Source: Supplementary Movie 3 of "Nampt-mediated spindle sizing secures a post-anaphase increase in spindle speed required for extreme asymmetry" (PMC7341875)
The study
Mouse oocytes divide very unequally in meiosis I, giving a large oocyte and a small polar body, and where the spindle lies matters for this. The authors deplete Nampt, an enzyme that makes the NAD precursor NMN, by injecting a morpholino (NamptMO) at the germinal vesicle (GV) stage, and test what it does in meiotic division.

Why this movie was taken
It is the Nampt-depleted example, paired with a control-morpholino oocyte in another movie. One live oocyte is filmed in a single panel. Grey is one brightfield plane; green is SiR-tubulin, a dye labelling spindle microtubules, shown as a maximum projection of a confocal stack (3.5 µm steps over 50 µm). Stacks were taken every 5 min. The printed clock is hours:minutes relative to germinal vesicle breakdown (GVBD, entry into meiosis I) and runs from 00:00 to 07:15. No scale bar is visible in the frames supplied.

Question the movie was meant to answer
When Nampt is depleted, where in the oocyte is the spindle over the hours after GVBD, and does its position change?

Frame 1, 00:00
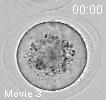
The system is a single fully grown mouse oocyte, held inside its zona pellucida (the faint rings around it), just entering meiosis I. Normally, once the germinal vesicle breaks down, microtubules nucleate around the condensing chromosomes from many acentriolar organizing centres, since oocytes lack centrioles, and over some hours gather into a bipolar, barrel-shaped spindle. In other work, that spindle forms near the centre and then moves to the cortex, driven mainly by actin. The anaphase there pinches off a small polar body and keeps most of the cytoplasm in the egg. Here Nampt has been depleted, which should limit NMN and so NAD supply; the test is whether the spindle still reaches the cortex.

At GVBD the oocyte is round and undivided, with a smooth cortex and no polar body. Coarse granules, probably organelle and vesicle aggregates, form a loose ring around a finer-textured central region and leave the peripheral cytoplasm comparatively clear. That centre is probably where the nucleus lay, as no sharp nuclear outline or nucleolus remains, fitting the clock's zero. SiR-tubulin shows no distinct structure yet, so no spindle has assembled to a detectable degree; sparse early microtubules could be too dim to see. Spindle position therefore cannot yet be judged.

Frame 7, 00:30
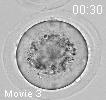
The oocyte is still in the earliest phase of meiosis I, before it has built a spindle that can be detected. SiR-tubulin still shows no distinct structure, so any microtubules now forming around the chromosomes are probably too sparse or dim to stand out. In other mouse oocytes a microtubule ball gathers around the chromosomes during the first hours after GVBD, so half an hour without a clear spindle does not by itself point to a defect from Nampt loss.

The cytoplasm is rearranging only locally. Individual granule clusters can be followed throughout and shift slightly against their neighbours, while the ring keeps its place around a finer-textured centre that looks a little more even. The organelles are therefore probably being jostled by cytoskeletal activity rather than carried in a directed flow. The cortex remains smooth, with no protrusion, and spindle position still cannot be judged.

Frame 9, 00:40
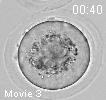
The oocyte is still preparing for spindle assembly, and its main visible change is in the former nuclear region. Over these ten minutes the fine-textured centre becomes more distinct from the granules around it. A faint curved edge now runs along one side, just inside the granule ring, and a smaller smooth, rounded patch lies beside it. The chromosomes and early microtubules probably occupy this area and keep large organelles out; in other mouse oocytes, endoplasmic reticulum and mitochondria gather around the forming spindle. Because this is a single brightfield plane, a slight focus change could also bring such an edge into view, so it is not evidence of a surviving nuclear envelope.

The granule clusters mostly keep their order, and they shift together with the cell and zona, so the oocyte has drifted rather than transported its contents. SiR-tubulin still shows no distinct spindle and the cortex remains smooth, so nothing yet separates this Nampt-depleted oocyte from normal timing.

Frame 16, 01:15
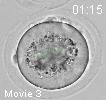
Microtubules are now accumulating around the chromosomes, the first detectable step of spindle assembly here. SiR-tubulin emerges by 01:00 as a faint haze in the fine-textured former nuclear region and persists there, brightening slightly by 01:10. At 01:15 weak signal also stretches across the granule-free interior toward the opposite side of the ring. This haze has no poles or clear long axis, so it probably reflects scattered nucleation from acentriolar organizing centres and around chromatin rather than a bipolar spindle. The extension appears only in this last frame and is near the detection limit, so it cannot yet be read as elongation or movement.

The microtubule mass starts in the oocyte's interior, well away from the cortex, so Nampt depletion has not prevented nucleation. The granule ring still encloses it, while the small rounded patch seen beside it at 00:40 is no longer distinct. Small bodies outside the membrane have become more obvious, but the oocyte has not divided.

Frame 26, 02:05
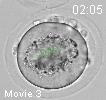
The oocyte is gathering its microtubules into a denser mass, moving from scattered nucleation toward an organised spindle. SiR-tubulin brightens over these 50 minutes and forms an oblique band along the long axis of the granule ring. The weak extension at 01:15 was therefore probably real, since signal spans much of the same interior at 01:30 and 01:40. By 02:05 the brightest signal lies close to the oocyte's centre, with a fainter flank on one side. Continued nucleation and motor-driven bundling around the chromosomes probably produce this concentration. The band's ends vary between frames and no focused poles are visible, so it cannot yet be called a bipolar spindle; compression also blurs its outline.

The microtubule mass remains inside the granule ring, far from the cortex, with no sustained movement toward it. That is expected this early, so it says little about Nampt loss. More small bodies sit outside the smooth membrane, but none is a polar body, as no division has occurred.

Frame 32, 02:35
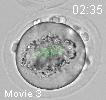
The oocyte is adding microtubules to its central array while the array's ends keep fluctuating. Total SiR-tubulin signal nearly doubles between 02:05 and 02:35, and its brightest part stays near the oocyte's centre. Toward the ring end marked by two dense granule arcs, the signal falls short at 02:10. From 02:15 it is back as far as it had reached at 01:30 and 02:00, so it recovers an earlier extent rather than growing past it. The opposite flank fades at 02:20, returns at 02:30 and weakens again at 02:35. Continued nucleation and polymerisation, with motor-driven sorting, probably add these microtubules, but nothing shows lasting growth at one end or travel of the whole array. No focused poles are visible, and compression makes the band's straight edges unreliable.

The array stops short of the small clearing inside those arcs, well away from the cortex. The ring keeps enclosing it, suggesting that the large organelles remain excluded from the assembling spindle. The oocyte drifts slightly with its contents, which is not spindle migration. With no protrusion or division, a central position at 02:35 is compatible with normal timing and does not yet reveal an effect of Nampt loss.

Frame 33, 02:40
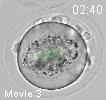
The oocyte is drawing its microtubules into a more continuous, elongated array, a step toward a bipolar spindle. At 02:35 SiR-tubulin was patchy, with faint signal spreading sideways toward the granules; by 02:40 the flank away from the dense granule arcs has filled in and the array spans nearly half the oocyte's diameter. Its breadth changes little, so it has lengthened more than it has narrowed. Motor-driven bundling and sorting of microtubules into parallel alignment could produce this, though one five-minute step is close to the earlier flicker and this flank had reached as far before. Neither end tapers to a clear pole, and compression squares off the end nearer the arcs.

The refilled flank is now as bright as the rest, so the array appears to be filling in along its whole length.

The whole oocyte has drifted slightly, but within it the array stays near the centre, enclosed by the granule ring and far from the cortex. Migration has not visibly begun, which is still compatible with normal timing.

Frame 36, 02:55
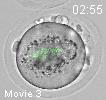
The oocyte is maintaining its elongated microtubule array rather than moving it. SiR-tubulin holds the same oblique band, with much the same length and tilt, through 02:55, so the elongated form seen at 02:40 was more than a one-frame fluctuation. Its brightest parts shift between frames, and the array looks thinner midway along only at 02:55, so neither shows a lasting reorganisation. Microtubule turnover and motor-driven sorting probably continue within this stable outline, but no focused poles can be resolved.

The organelles are still rearranging around it: the two dense granule arcs come closer together and by 02:55 form a nearly continuous curve around the clearing beyond the array's end. Local cytoskeletal forces could draw them together, although a small focus change in this single plane could also fill the gap.

The whole oocyte drifts slightly, and relative to its membrane the array stays near the centre. Nearly three hours after GVBD, that still does not distinguish failed migration from migration yet to start.

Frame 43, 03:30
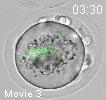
The microtubule array has begun to shift off-centre along its own long axis, toward the cortex opposite the dense granule arcs. Both ends of the SiR-tubulin band move relative to the membrane: the leading end reaches farther out from about 03:05 and the trailing end retreats by 03:20, after which the offset roughly holds. At 03:20 the leading tip is about two-thirds of the way from the oocyte's centre to its membrane. The signal also brightens toward the leading half, while at 03:30 the trailing half looks broader and more diffuse.

This is probably the start of spindle migration, which in other mouse oocytes is mainly actin-driven and often follows the spindle axis. Microtubule growth at one end with loss at the other could look similar. The step is small, and clear cytoplasm still separates the array from the cortex, so Nampt loss has not abolished movement, but whether it completes is open.

The granule curve loosens again, with granules now scattered through the clearing, so its closure at 02:55 was transient. A rounded body outside the membrane becomes sharply outlined from 03:05, where fainter outlines were already present. It is not a polar body: it lies far from the spindle, and the oocyte has not divided.

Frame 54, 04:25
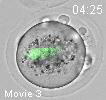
The oocyte is reinforcing its spindle microtubules and sliding the spindle back and forth along its axis, with little net migration. Total SiR-tubulin signal rises by about half. By 03:40 the spindle has slipped closer to the centre; from 04:00 its leading end regains its off-centre position, and by 04:25 the leading half is clearly brighter and broader while the trailing half tapers. The outward shift seen by 03:30 is therefore not steady migration, and part of it may reflect uneven microtubule density.

Continued polymerisation and bundling probably add microtubules toward the leading end, though the array tilting in depth could also change its projected shape. Its outer tip now reaches the granules at that end of the ring, but a band of clear cytoplasm still separates it from the membrane. Position has barely advanced since 03:30, so migration is either slow or paused; this interval alone cannot attribute that to Nampt loss.

The rounded body outside the membrane has faded to a granular trace by 04:25, either by losing focus or by breaking up. The oocyte remains undivided.

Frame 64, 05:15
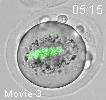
The oocyte first pushes its spindle farther toward the cortex and then lets it slip back, so this migration attempt does not hold. At 04:45–04:50 the leading end of the SiR-tubulin band reaches its outermost point so far, nearly three-quarters of the way from the oocyte's centre to its membrane. It eases back from 04:55 and has clearly retreated by 05:15, while the trailing end extends toward the dense granule arcs. Because both ends shift the same way and the spindle's length hardly changes, this is mainly a slip of the whole spindle: its midpoint goes from about three-tenths of the radius off-centre to little more than one-tenth.

Weak or poorly balanced forces on the spindle, normally supplied by actin, could let it recoil. Microtubules also fill in the once-faint trailing half, which evens out the band, and a tilt in depth could add to the apparent shift. The trailing end's square edge comes from compression and does not define a pole.

More than five hours after GVBD, the spindle has made no lasting advance. In the paired control oocyte the spindle's centre is already about a third of the way to the membrane at 05:20. That begins to fit impaired migration, but one oocyte, still undivided, cannot show that Nampt loss caused it.

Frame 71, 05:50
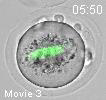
The oocyte lets its spindle drift still closer to the centre while adding microtubules to the trailing half, with no progress toward the cortex. Between 05:35 and 05:45 the SiR-tubulin band reaches its most central position since it moved off-centre: the leading end draws back and the trailing end extends, leaving the midpoint less than a tenth of the radius off-centre. By 05:50 the band has edged outward again. Its trailing half brightens and lifts slightly toward the nearer of the two granule arcs. Faint signal flickers in the clearing beyond it, clear from 05:35, strongest at 05:45 and weaker at 05:50. Polymerisation or a loosely focused pole could produce this weak extension, as could a small rotation or tilt of the spindle, though compression may spread signal there too.

The granule ring still encloses the spindle, and clear cytoplasm separates both ends from the membrane. In the paired control oocyte the spindle's centre is about a third of the way to the membrane at 05:40. Nearly six hours after GVBD, with no division, this central position fits delayed or impaired migration, but a late start remains possible.

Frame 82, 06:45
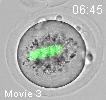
The oocyte is slowly edging its spindle outward again, toward the cortex it had approached earlier. The faint SiR-tubulin in the clearing persists at 06:00, weakens by 06:20 and is gone from 06:25, so that trailing extension was transient, probably a short-lived microtubule fringe or a change in tilt. Over the same period the leading end of the band moves outward and the trailing end withdraws, mostly between 06:10 and 06:35. The midpoint ends nearly a fifth of the radius off-centre and then holds through 06:45. Because both ends move the same way at almost constant length, this is a small shift of the whole spindle rather than growth at one end. The leading half looks brighter, but it lies over paler cytoplasm, and SiR-tubulin itself is about even between the halves.

This could be weak actin-driven transport beginning to outweigh whatever pulls the spindle back, though actin is not labelled. The leading tip is about two-thirds of the way to the membrane, with clear cytoplasm beyond the granules. The paired control spindle is by now far more eccentric, its centre almost halfway to the membrane. SiR-tubulin shows no gap or anaphase midzone, and the cortex is smooth, so completion of migration remains possible.

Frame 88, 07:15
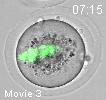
The oocyte is now moving its spindle decisively to the cortex. From 06:55 the leading end of the SiR-tubulin band passes beyond the granules while the trailing end follows in step, and by 07:10 the spindle's midpoint has moved outward by about a tenth of the oocyte's diameter. By 07:15 the tip reaches the membrane or nearly so. Because both ends travel while the membrane and granule ring hold their places, this is mainly transport of the spindle along its axis, not growth at one end. In other mouse oocytes cytoplasmic F-actin rises steeply from 20–30 min before anaphase, and actin-driven movement continues after anaphase starts (PMC6168559). The source of force here is not visible.

Between 07:10 and 07:15 the band lengthens by about one-seventh, mostly by its trailing end stretching back while the tip stays at the cortex; any narrowing near its middle is slight. That fits early anaphase, in which the spindle lengthens before its midzone narrows (PMC6168559), but one compressed frame without labelled chromosomes cannot establish it. The spindle spans over half the oocyte's diameter, so its midpoint stays well inside despite cortical contact. Division there could give an oversized polar body, but no furrow or protrusion has appeared.

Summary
A mouse oocyte builds its meiotic spindle without centrioles, then must bring it to the cortex so that anaphase discards little cytoplasm. This Nampt-depleted oocyte showed no detectable microtubule structure at GVBD (00:00). SiR-tubulin emerged in the former nuclear region by about 01:00, gathered into a band by 02:05 and formed a stable elongated array by 02:40–02:55. The spindle lay inside a ring of organelle-rich granules and kept gaining microtubule signal.

The spindle then moved back and forth along its own axis. It shifted outward by 03:20, slipped back by 03:40, and reached farther at 04:45–04:50, with its tip nearly three-quarters of the way from centre to membrane. It had returned almost to the centre by 05:40, then crept outward from about 06:10. Assembly therefore seemed active without lasting transport. From 06:55 both ends moved outward together, and by 07:15 the leading tip was at or almost at the membrane. In other mouse oocytes actin drives such movement (PMC6168559); its contribution here is unseen. The movie stops with no furrow or polar body, so the division itself is not shown.

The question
The spindle formed near the centre and stayed in the interior until about 06:50, but its position was not fixed: it made at least two outward excursions that did not hold. Between 06:55 and 07:15 it moved lengthwise to the cortex, while its midpoint remained well inside because the spindle is so long. Compare 02:55, 04:45, 05:40 and 07:15.

The paired control oocyte behaved differently. From about 04:20 its spindle moved outward with only small reversals; its centre was a third of the way to the membrane at 05:20 and almost halfway at 06:45, when the depleted spindle was nearly a fifth of the way out. A protrusion had formed there by 07:20. The pair fits unsteady, late migration after Nampt loss, but it is one oocyte of each kind, depth is collapsed, and neither chromosomes nor division of the depleted oocyte is shown.

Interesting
The depleted spindle was long for its cell: about 45% of the oocyte's diameter from 02:50 to 06:50, against roughly 30–35% in the control from 04:00 to 07:15. It changed little in length until 07:15, when it reached just over half. A long spindle can touch the cortex while its midzone stays deep, favouring a large polar body, as proposed for Mos-depleted oocytes (PMC6168559). I am fairly confident of the difference between these two cells, less so of its cause, since tilt shortens a projected spindle. Three-dimensional lengths in control, depleted and NMN-supplemented oocytes would test this.

The late movement was followed by a sudden lengthening of about one-seventh at 07:15. Approaching anaphase might trigger the transport, since in other oocytes F-actin rises steeply shortly before anaphase and post-anaphase movement can compensate for failed earlier migration (PMC6168559). My confidence is low to moderate, since the lengthening rests on one compressed frame. Labelled chromosomes, faster imaging and filming through cytokinesis would time the two events.

Every outward excursion went toward the same cortex that the spindle finally reached. A lasting polarity might bias direction, or the spindle may simply slide along its fixed long axis toward the nearer side. SiR-tubulin was stronger in that leading half around 04:25, but about even by 06:45, so microtubule density alone is a weak candidate for the cue. Labelled poles and cortical actin, followed across many oocytes, would test this.

